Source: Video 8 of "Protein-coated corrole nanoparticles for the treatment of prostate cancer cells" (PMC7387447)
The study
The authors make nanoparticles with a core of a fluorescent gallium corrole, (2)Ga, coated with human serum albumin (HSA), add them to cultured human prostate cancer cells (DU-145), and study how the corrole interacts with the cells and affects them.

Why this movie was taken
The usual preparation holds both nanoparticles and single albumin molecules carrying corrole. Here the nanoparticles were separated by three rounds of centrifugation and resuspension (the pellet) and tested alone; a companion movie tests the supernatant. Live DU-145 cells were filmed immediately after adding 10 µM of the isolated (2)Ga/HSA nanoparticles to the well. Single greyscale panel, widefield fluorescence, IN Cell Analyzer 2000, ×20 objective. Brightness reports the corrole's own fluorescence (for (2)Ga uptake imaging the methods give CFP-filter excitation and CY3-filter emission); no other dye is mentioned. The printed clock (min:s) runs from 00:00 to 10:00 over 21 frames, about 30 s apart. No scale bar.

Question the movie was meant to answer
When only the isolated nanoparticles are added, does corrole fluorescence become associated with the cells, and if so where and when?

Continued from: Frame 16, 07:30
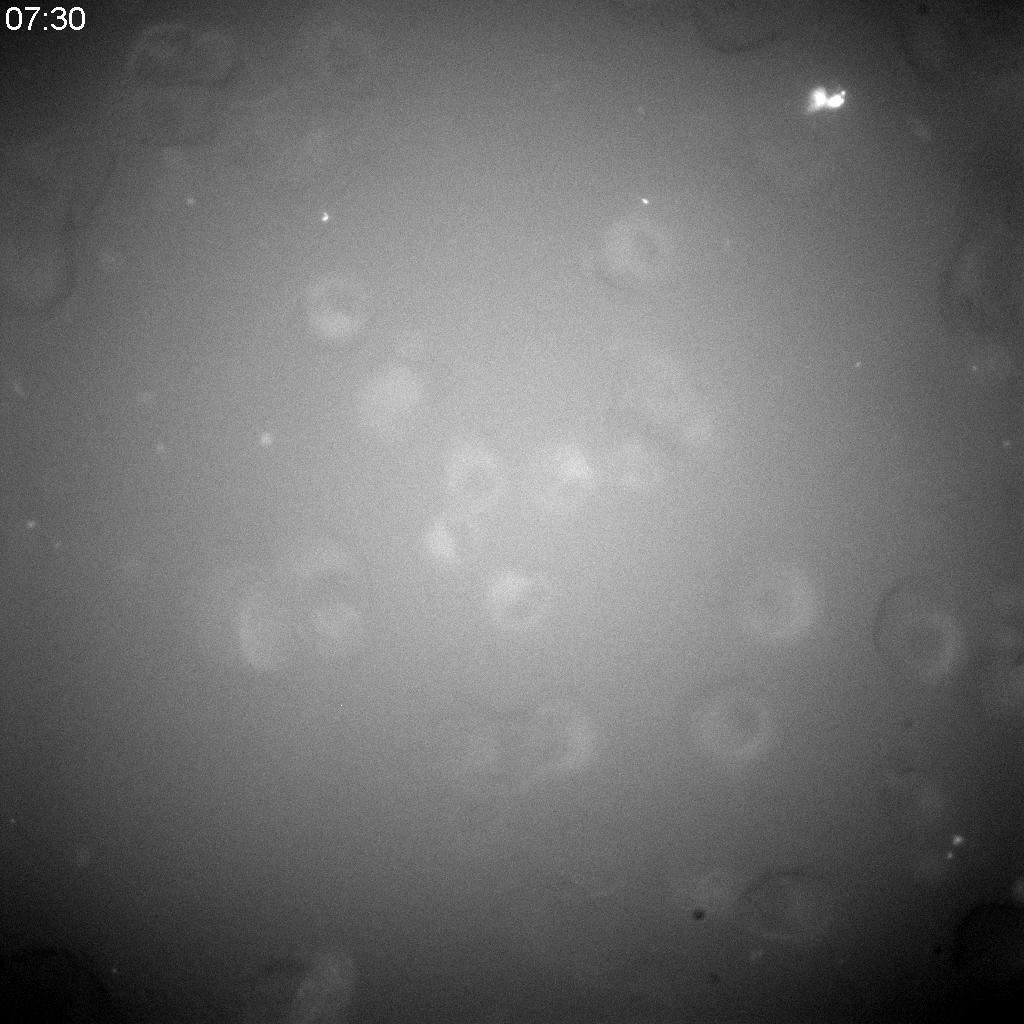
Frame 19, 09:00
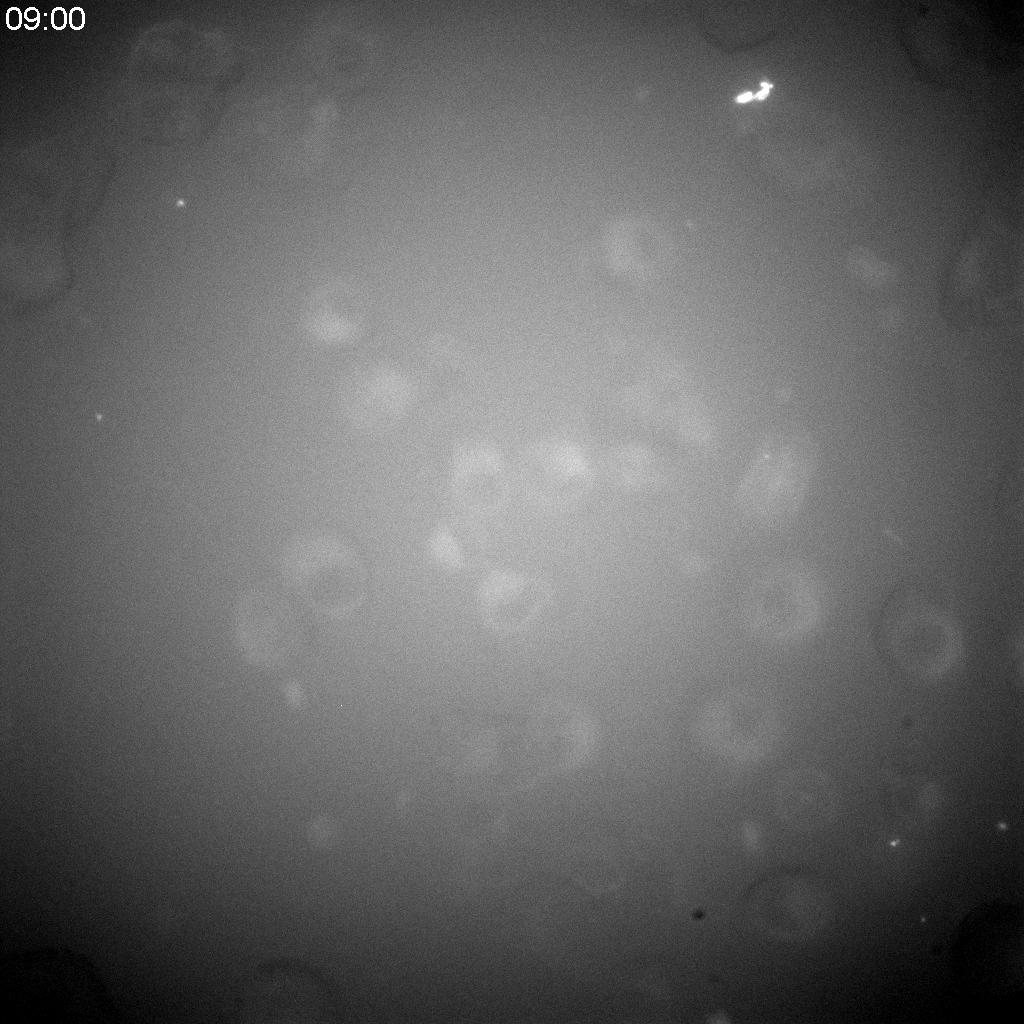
The DU-145 cells hold a modest corrole signal that has nearly levelled off: averaged over the cells, the excess over the medium is about the same at 09:00 as at 07:30. Many keep a consistent arrangement, a brighter band or cap beside or around a dimmer zone. The right-hand central cell and the lower central cell keep their patches on the same side while the medium dims slightly, and the upper-left cell's patch becomes a little brighter, so cell-associated corrole fits far better than passing cargo. The dimmer zone is probably the nucleus, with corrole in the surrounding cytoplasm or membrane, but widefield cannot separate these or exclude optical shading. The plateau could mean that accessible sites are filling or that supply has slowed; the movie does not say which.

The inner cell of the left-hand pair now shows a similar dim centre once an overlapping pale body has cleared. Its outer neighbour's crescent has softened into a paler, more even disc that is still brighter than the medium, so it has kept its signal.

A cell-sized pale body beside the central group appears only at 09:00, so it probably drifted in as a defocused aggregate or floating cell. The saturated aggregate keeps tumbling past, but more slowly.

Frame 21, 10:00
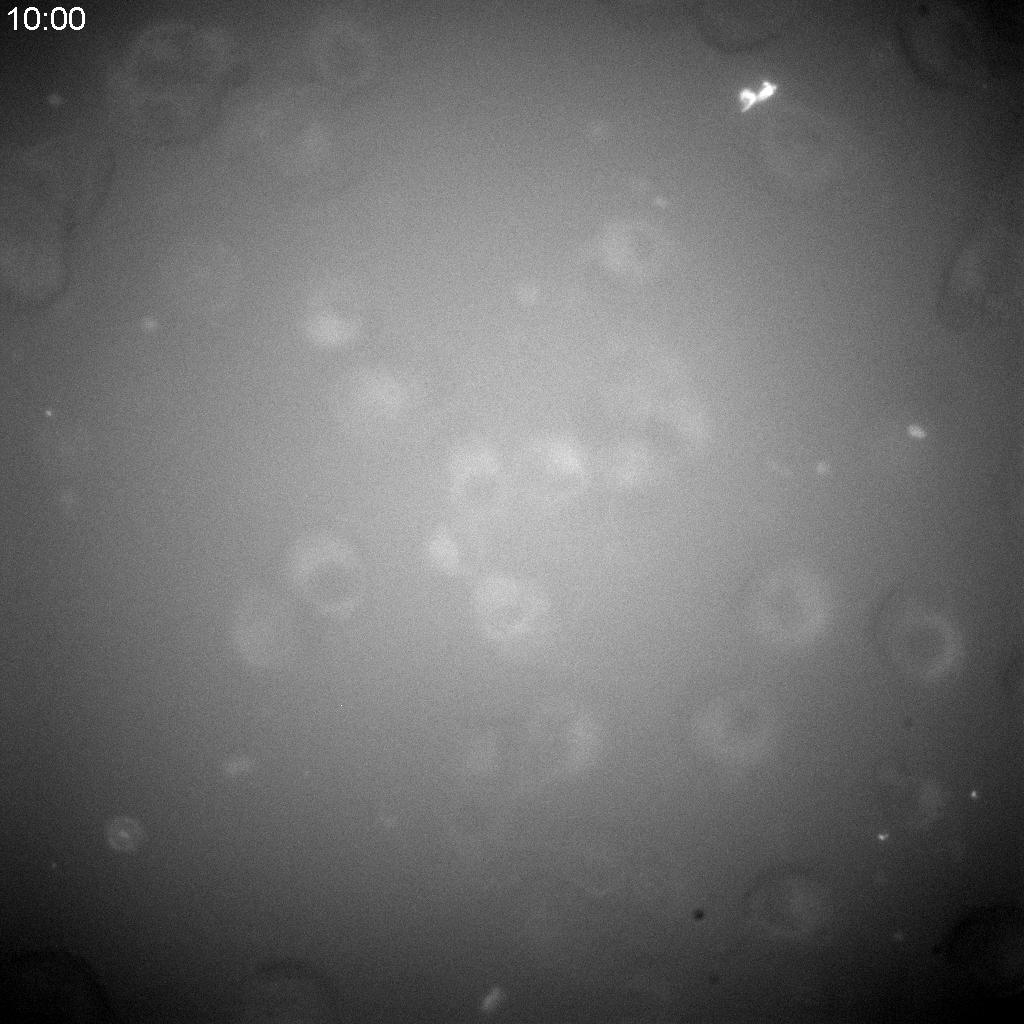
The DU-145 cells end the ten minutes with a small but general corrole signal: every cell that could be followed is now brighter than the medium, whereas all were darker at the start. None is flooded evenly. The right-hand and upper-left central cells keep their patches in place, and the lower central cell still has a brighter cap and rim around a dim, probably nuclear, zone. A large ringed body overlapped that cell at 09:30 and was gone by 10:00, leaving no obvious deposit; it was probably a defocused particle passing above.

The pale body beside the central group vanished by 09:30, confirming that it was suspended material. The saturated aggregate turned but barely moved over this minute; it may be loosely held or in slower fluid.

Isolated nanoparticles therefore give weak association over several minutes. In the companion movie of the supernatant, all nine cells followed exceeded the medium by 01:30, a point most cells here reached only between 03:30 and 05:00, so dissolved albumin-corrole seems to act faster, though each is one field. Release at the surface into the plasma membrane, then spread to organelles, was reported for transferrin-coated gallium corrole particles on these cells (PMC9841519). It would fit, but surface binding and internalisation remain unresolved here.

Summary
DU-145 cells are enclosed by membranes that should stop whole particles. Corrole can therefore enter by endocytosis, or leave the particle core and partition into lipid. At 00:00 the corrole was mostly outside, and every readable cell was a silhouette darker than the glowing medium. By 01:30 the silhouettes had faded, although the medium was nearly as bright as at the start. By 03:30 the central cells were slightly brighter than the medium, by 05:00 nearly all the cells followed were, and from 07:00 all were; the inner cell of the left-hand pair changed last. The excess then levelled off between 07:30 and 10:00. Several cells kept stable caps beside a dimmer, probably nuclear, zone. Brightness scaling cannot explain this reversal, because it is seen at matched medium brightness. Refraction or a focus change shapes the rims, but redistributes light and should not alone give a net gain over whole cells. No cell flooded evenly. Aggregates kept drifting past, and the largest, at 06:30, left the cells beneath it no brighter than their neighbours by 07:00. The system thus shows weak, general association over several minutes.

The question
The movie answers partly. Corrole fluorescence does become associated with the cells when only isolated nanoparticles are added. It is absent or undetectable at 00:00, hinted at by 01:30, first convincing in central cells at 03:30, near-general by 05:00 and maintained to 10:00. It lies in caps or bands around a dimmer centre, consistent with membrane or cytoplasm outside the nucleus. The movie does not show whether corrole is inside or on the surface, nor whether whole particles or released molecules carry it. Because packed corrole was strongly quenched in related particles (PMC6381154), brightening may report unpacking as well as arrival, so brightness does not give an amount. In the companion supernatant movie all the cells followed passed the medium by 01:30, so dissolved albumin-corrole seems faster, with the caution that each movie is one field.

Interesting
1. Several cells keep one-sided caps from about 05:00 to 10:00. These could mark polarised endocytosis, an organelle-rich region or an off-centre nucleus. In earlier work with albumin- or transferrin-coated gallium corrole particles, corrole lay mainly in endoplasmic reticulum and lysosomes after 24 hours (PMC6381154), which is far later than this. I am fairly confident that the caps persist, but not of their cause. Confocal imaging with membrane, nuclear and endosome dyes, at 4 °C and 37 °C, would separate binding from uptake.

2. Neighbouring cells differ in timing and strength: central cells passed the medium by 03:30, the inner cell of the left-hand pair only after 06:00. Uptake could depend on membrane state, cell cycle or local particle supply. Confidence in a biological cause is low to moderate, because illumination and focus also vary across the field. Flow cytometry with viability and cell-cycle dyes would test this.

3. Large bright bodies drift through the well, so the isolated particles may clump after pelleting or in medium, leaving less cargo small enough to engulf. Clumping is likely, but floating cells or debris are possible, and any effect on uptake is a guess. Light scattering in culture medium, cell-free wells and filtered particles would test it.

